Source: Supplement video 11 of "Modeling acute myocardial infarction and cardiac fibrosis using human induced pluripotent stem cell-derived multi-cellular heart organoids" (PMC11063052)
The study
The authors grow two kinds of 3D organoid from human iPSCs, cardiac organoids (COs, mostly cardiomyocytes) and heart organoids (HOs, cardiomyocytes with fibroblasts and endothelial cells). They expose them to chemical ischemia (CoCl2, no glucose), then to reperfusion medium rich in glucose and calcium for 72 h, and then to TGF-β1 for 7 days (the "IR-fibrosis" protocol).

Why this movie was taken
Videos 11 and 12 are cited together for the real-time calcium transient assay of IR-fibrosis organoids. The file has no descriptive caption; it probably shows COs, with HOs in Video 12, but the order is not stated. Green is taken to be a fluorescent calcium signal (brighter when calcium rises); the dye is not named in the available text. One panel, several whole organoids in the field. No clock or scale bar is visible in the supplied frames; frame interval and scale are not known.

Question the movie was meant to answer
Do the organoids show calcium transients and beating after this treatment, and with what rhythm, strength and speed?

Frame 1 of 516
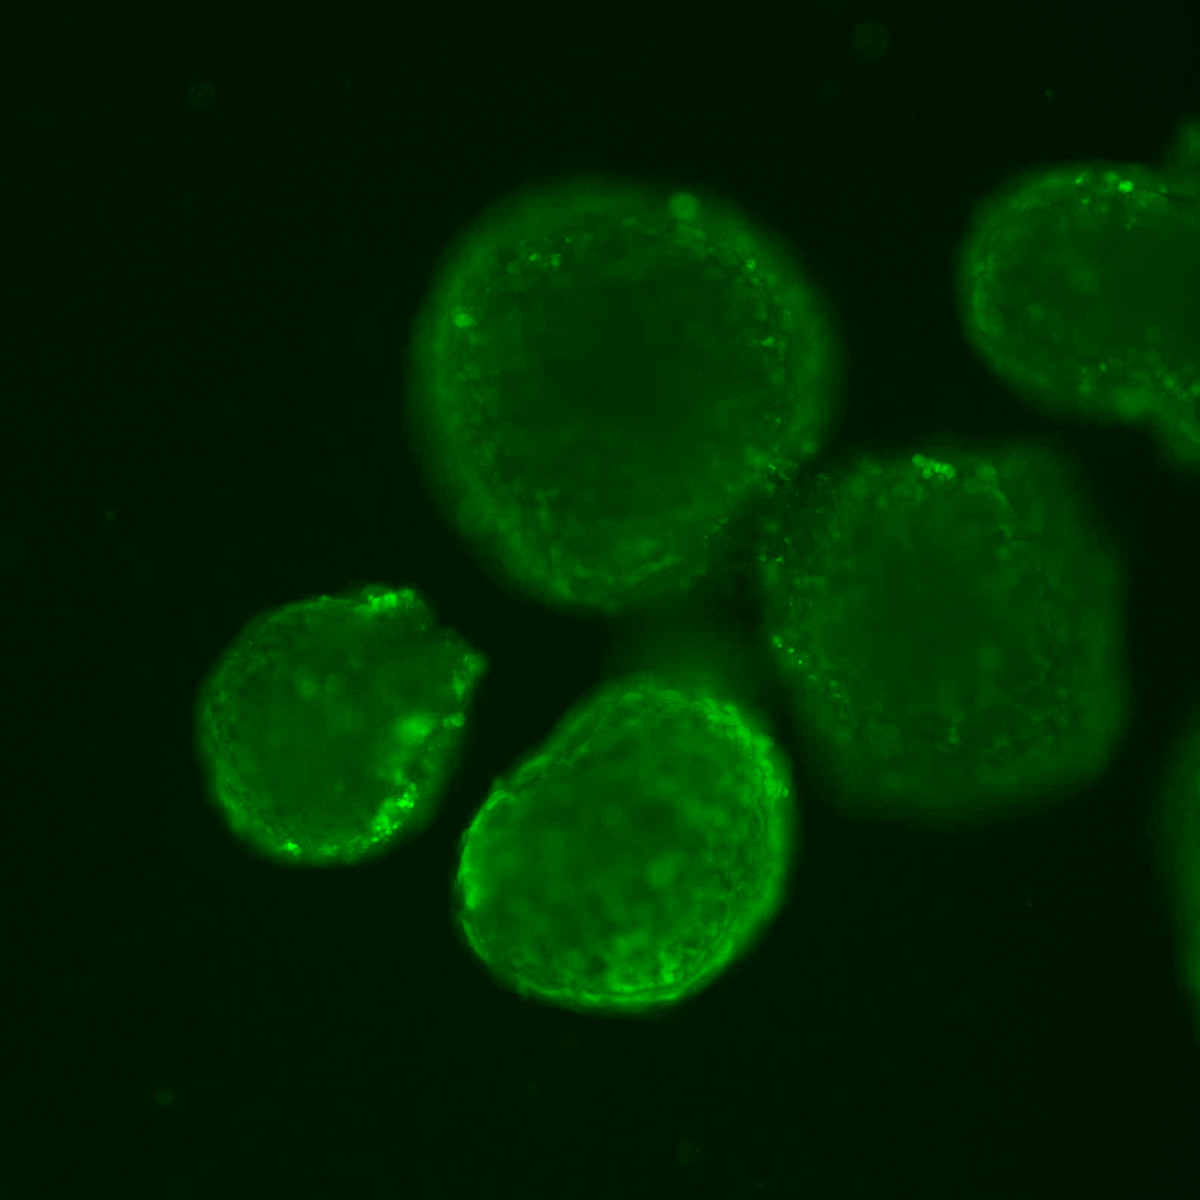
These are whole cardiac microtissues grown from human iPSCs, probably cardiomyocyte-only organoids, that have been through chemical ischemia, reperfusion and a week of TGF-β1. In a healthy cardiomyocyte, an action potential opens L-type calcium channels, the entering calcium triggers ryanodine receptors to empty the sarcoplasmic reticulum, and the cytosolic surge makes the myofilaments shorten; SERCA and the sodium-calcium exchanger then clear it. Gap junctions spread the excitation, so a well-coupled organoid should flash and contract as one unit. Injury and TGF-β1 signalling could weaken calcium handling, coupling or pacemaking, and the recording tests what survives.

At this moment every organoid holds a calcium signal, but one frame cannot separate resting calcium from a transient in progress. The smooth oval organoid is brightest throughout, so it may be caught during a transient, or may simply have loaded more dye or lie better in focus. The large round organoid glows mainly in its outer layer, with a dim core, which probably reflects poor dye and light penetration, though a less viable centre is possible. Small bright points at the organoid margins are probably calcium-overloaded or dying cells, or trapped dye. The smallest organoid has a notched, ragged edge, suggesting local damage or incomplete compaction.

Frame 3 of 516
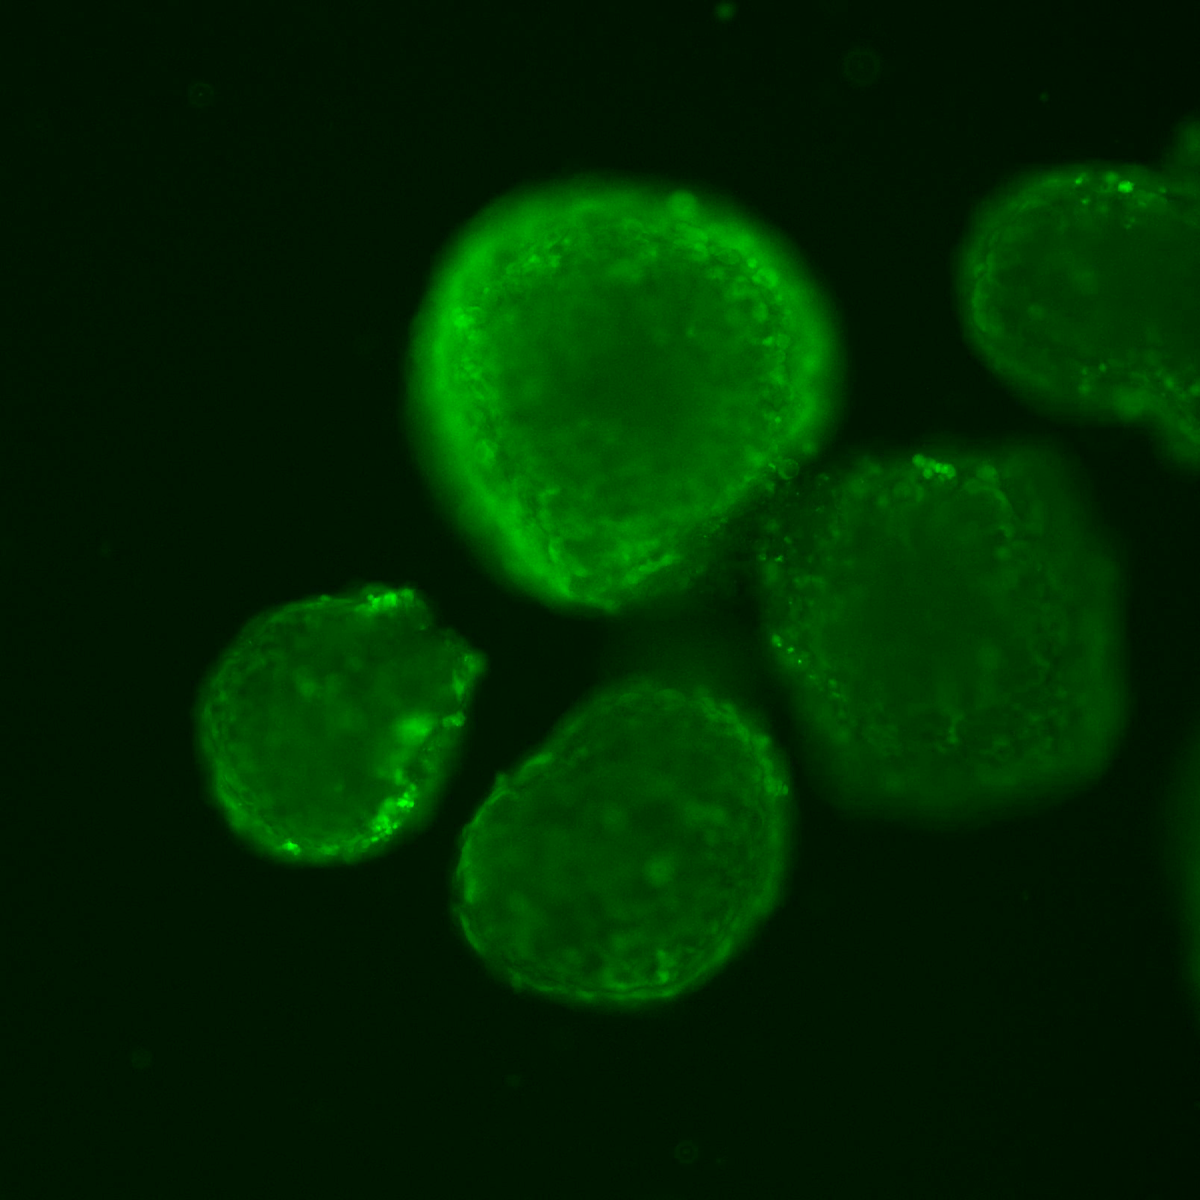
The large round organoid fires a calcium transient: after sitting near its resting level, its whole rim is bright in the next new image. A rise across the whole organoid fits an action potential spreading through gap junctions and triggering sarcoplasmic reticulum release in many cardiomyocytes nearly together, so its cells remain excitable and coupled after the injury protocol. How fast it rose is not shown, because this image then repeats for several frames and a sampling gap probably lies beside it. The flank away from the polygonal organoid is brightest, but one image cannot show whether excitation began there or that side simply holds more dye. The core brightens less, and some of that may be out-of-focus light.

The oval organoid does the opposite, losing most of its signal over the same step after staying high. This settles the earlier doubt: it was caught during a transient, and SERCA and the sodium-calcium exchanger have probably now cleared most of its calcium. The opposite changes rule out a lamp flicker and suggest separate pacemaking in each organoid. The notched, polygonal and cropped upper organoids stay steady, so they are either between beats or quiescent.

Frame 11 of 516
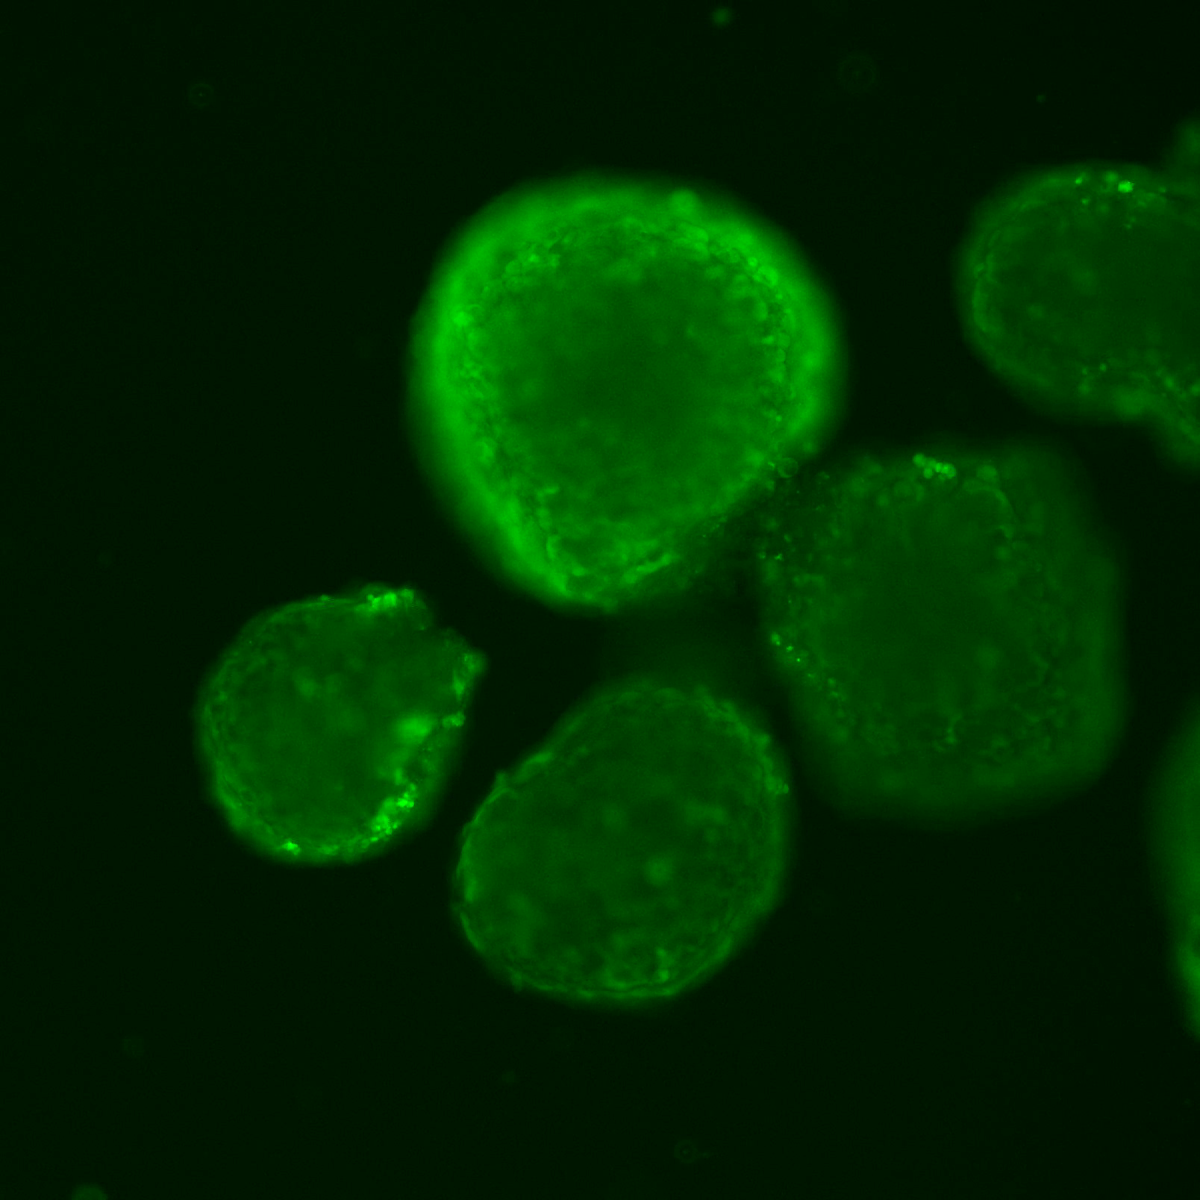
The large round organoid is at the height of its calcium transient, and excitation has now reached its far side: since the last image the flank away from the notched organoid has brightened most, while the flank facing the notched and oval organoids has hardly changed. A wave that entered near the notched organoid and crossed through gap junctions would do this, although one pair of images cannot exclude regional differences in release. The apparent plateau is a single image repeated for eight frames, so it says nothing about how long release outlasts clearance. The granular surface cells have shifted with the rise, by a small amount that steady neighbours do not share, so calcium is probably still making the myofilaments shorten.

The organoid at the field's edge now brightens strongly and bulges farther into view while its neighbours hold position. A stage shift is therefore unlikely, and a calcium transient with contraction is the likeliest reading, though tissue moving into view contributes to the extra signal. The oval organoid is close to its resting signal, as expected between beats, and the notched, polygonal and upper organoids remain steady. Activity is thus still unsynchronised across organoids.

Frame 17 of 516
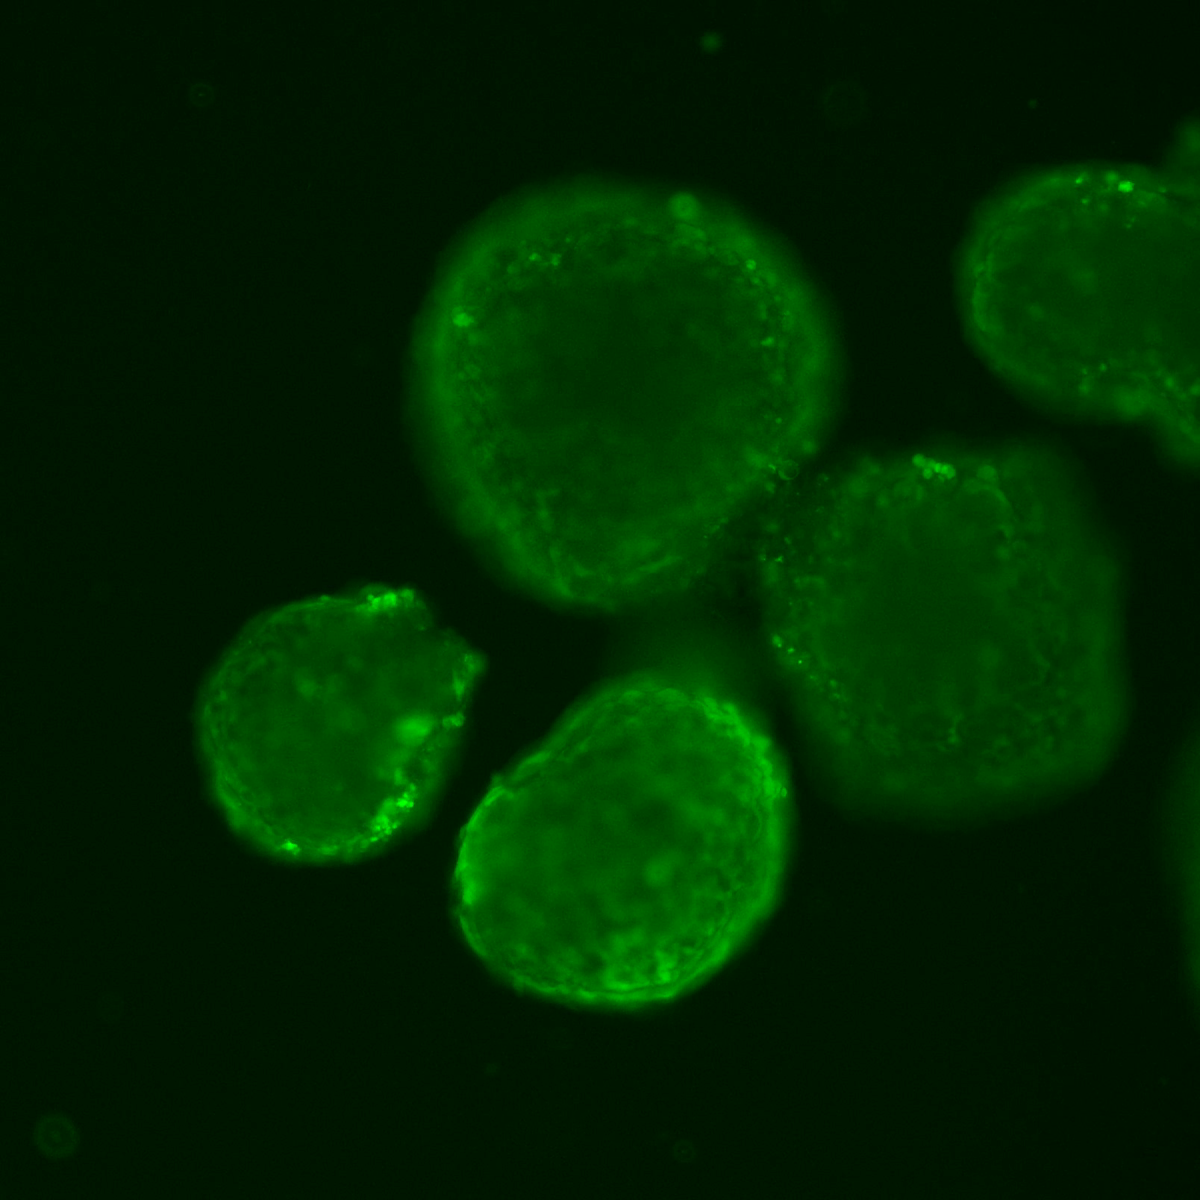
The large round organoid is now clearing its calcium: SERCA and the sodium-calcium exchanger have probably overtaken release. Its signal eases at first, then drops steeply across rim and core together, and fades more slowly. The steep step may be exaggerated by uneven frame timing, since the two frames before it look nearly identical. A few rim points stay bright as the tissue around them dims, which favours calcium-overloaded cells or trapped dye over beating cells.

The oval organoid fires again, brightening throughout within one frame step and then declining only gradually. This second transient shows repeated activity, so its pacemaking, coupling and calcium stores have survived enough to restart a beat. Its rise coincides with the round organoid's fall, as the reverse did earlier, but independent rhythms could explain this.

The edge organoid dims and withdraws, consistent with relaxation. The notched, polygonal and upper organoids stay steady while the others cycle, making quiescence likelier, though slow pacing remains possible.

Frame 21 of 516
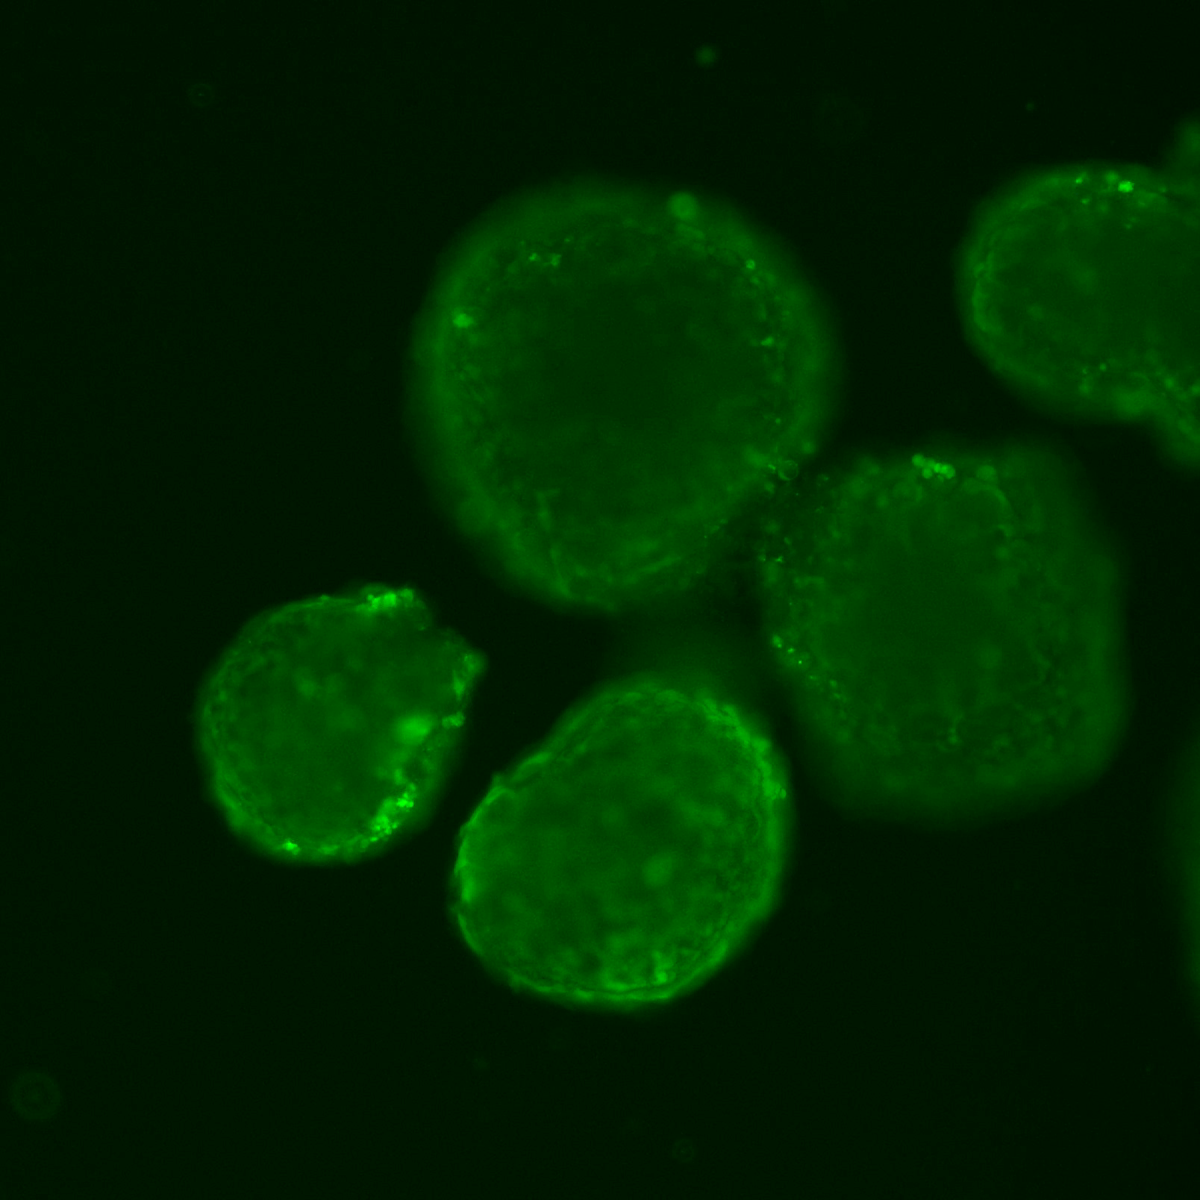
The oval organoid is clearing the calcium from its second transient. Its signal slips slowly at first and then faster, across surface and interior together, whereas the rise took a single step. That asymmetry is expected: ryanodine receptors release calcium down a steep gradient in a regenerative burst, while SERCA and the sodium-calcium exchanger must transport it out against one. Sparse sarcoplasmic reticulum in immature iPSC cardiomyocytes, injury-impaired SERCA or calcium held by the dye could each lengthen the tail, and without a frame interval or untreated control this movie cannot choose among them. The tissue is still shortened while calcium falls: the surface cells have moved farther than when calcium peaked, by a percent or so of the organoid's width. Force normally lags calcium, so relaxation has not yet caught up with clearance.

The round organoid dims only slightly further, finishing its own decay near rest, and has not fired again. The notched, polygonal and upper organoids hold steady, which argues against bleaching or lamp drift as the cause of the oval's decline. No organoid starts a new transient in this interval.

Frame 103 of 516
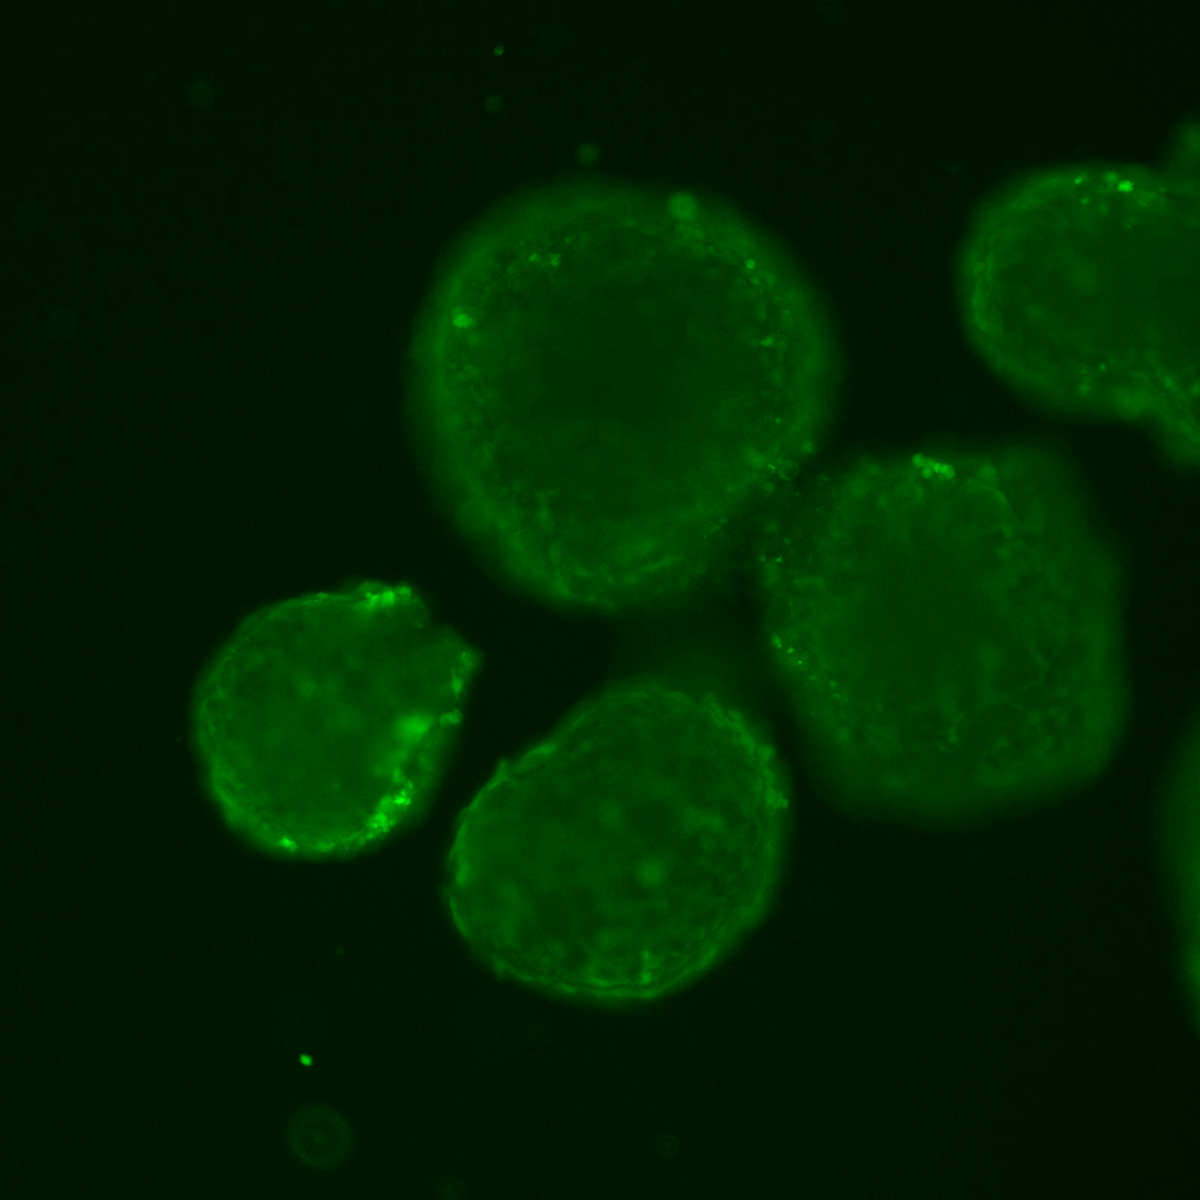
The three beating organoids have kept up steady calcium cycles, each at its own pace: the round one fires about every 20 to 21 frames, the oval about every 19 to 20 and the edge organoid about every 16, so pacemaking, coupling and store refilling are sustained. In the round organoid's latest beat the rise is caught halfway and is more advanced on the flank facing the notched and oval organoids than on the opposite flank, as in its beat near frame 67. A repeated order of this kind suggests a leading pacemaker site on that side and conduction across the tissue. The signal then clears in graded steps to near its resting level each time, so diastolic calcium is not visibly accumulating, although uncalibrated dye cannot give its concentration.

Contraction follows calcium in both tracked organoids. Surface cells move by about half a percent of the round organoid's width and one percent of the oval's, and the motion peaks a frame or two after calcium, as excitation-contraction coupling requires. The oval fires just after the round one, with a lag that shrinks over successive beats, which favours independent pacemakers over a fixed link. Its far flank has also crept outward, but the silent notched organoid drifts too, so that is not relaxation. The notched, polygonal and upper organoids show no clear transient.

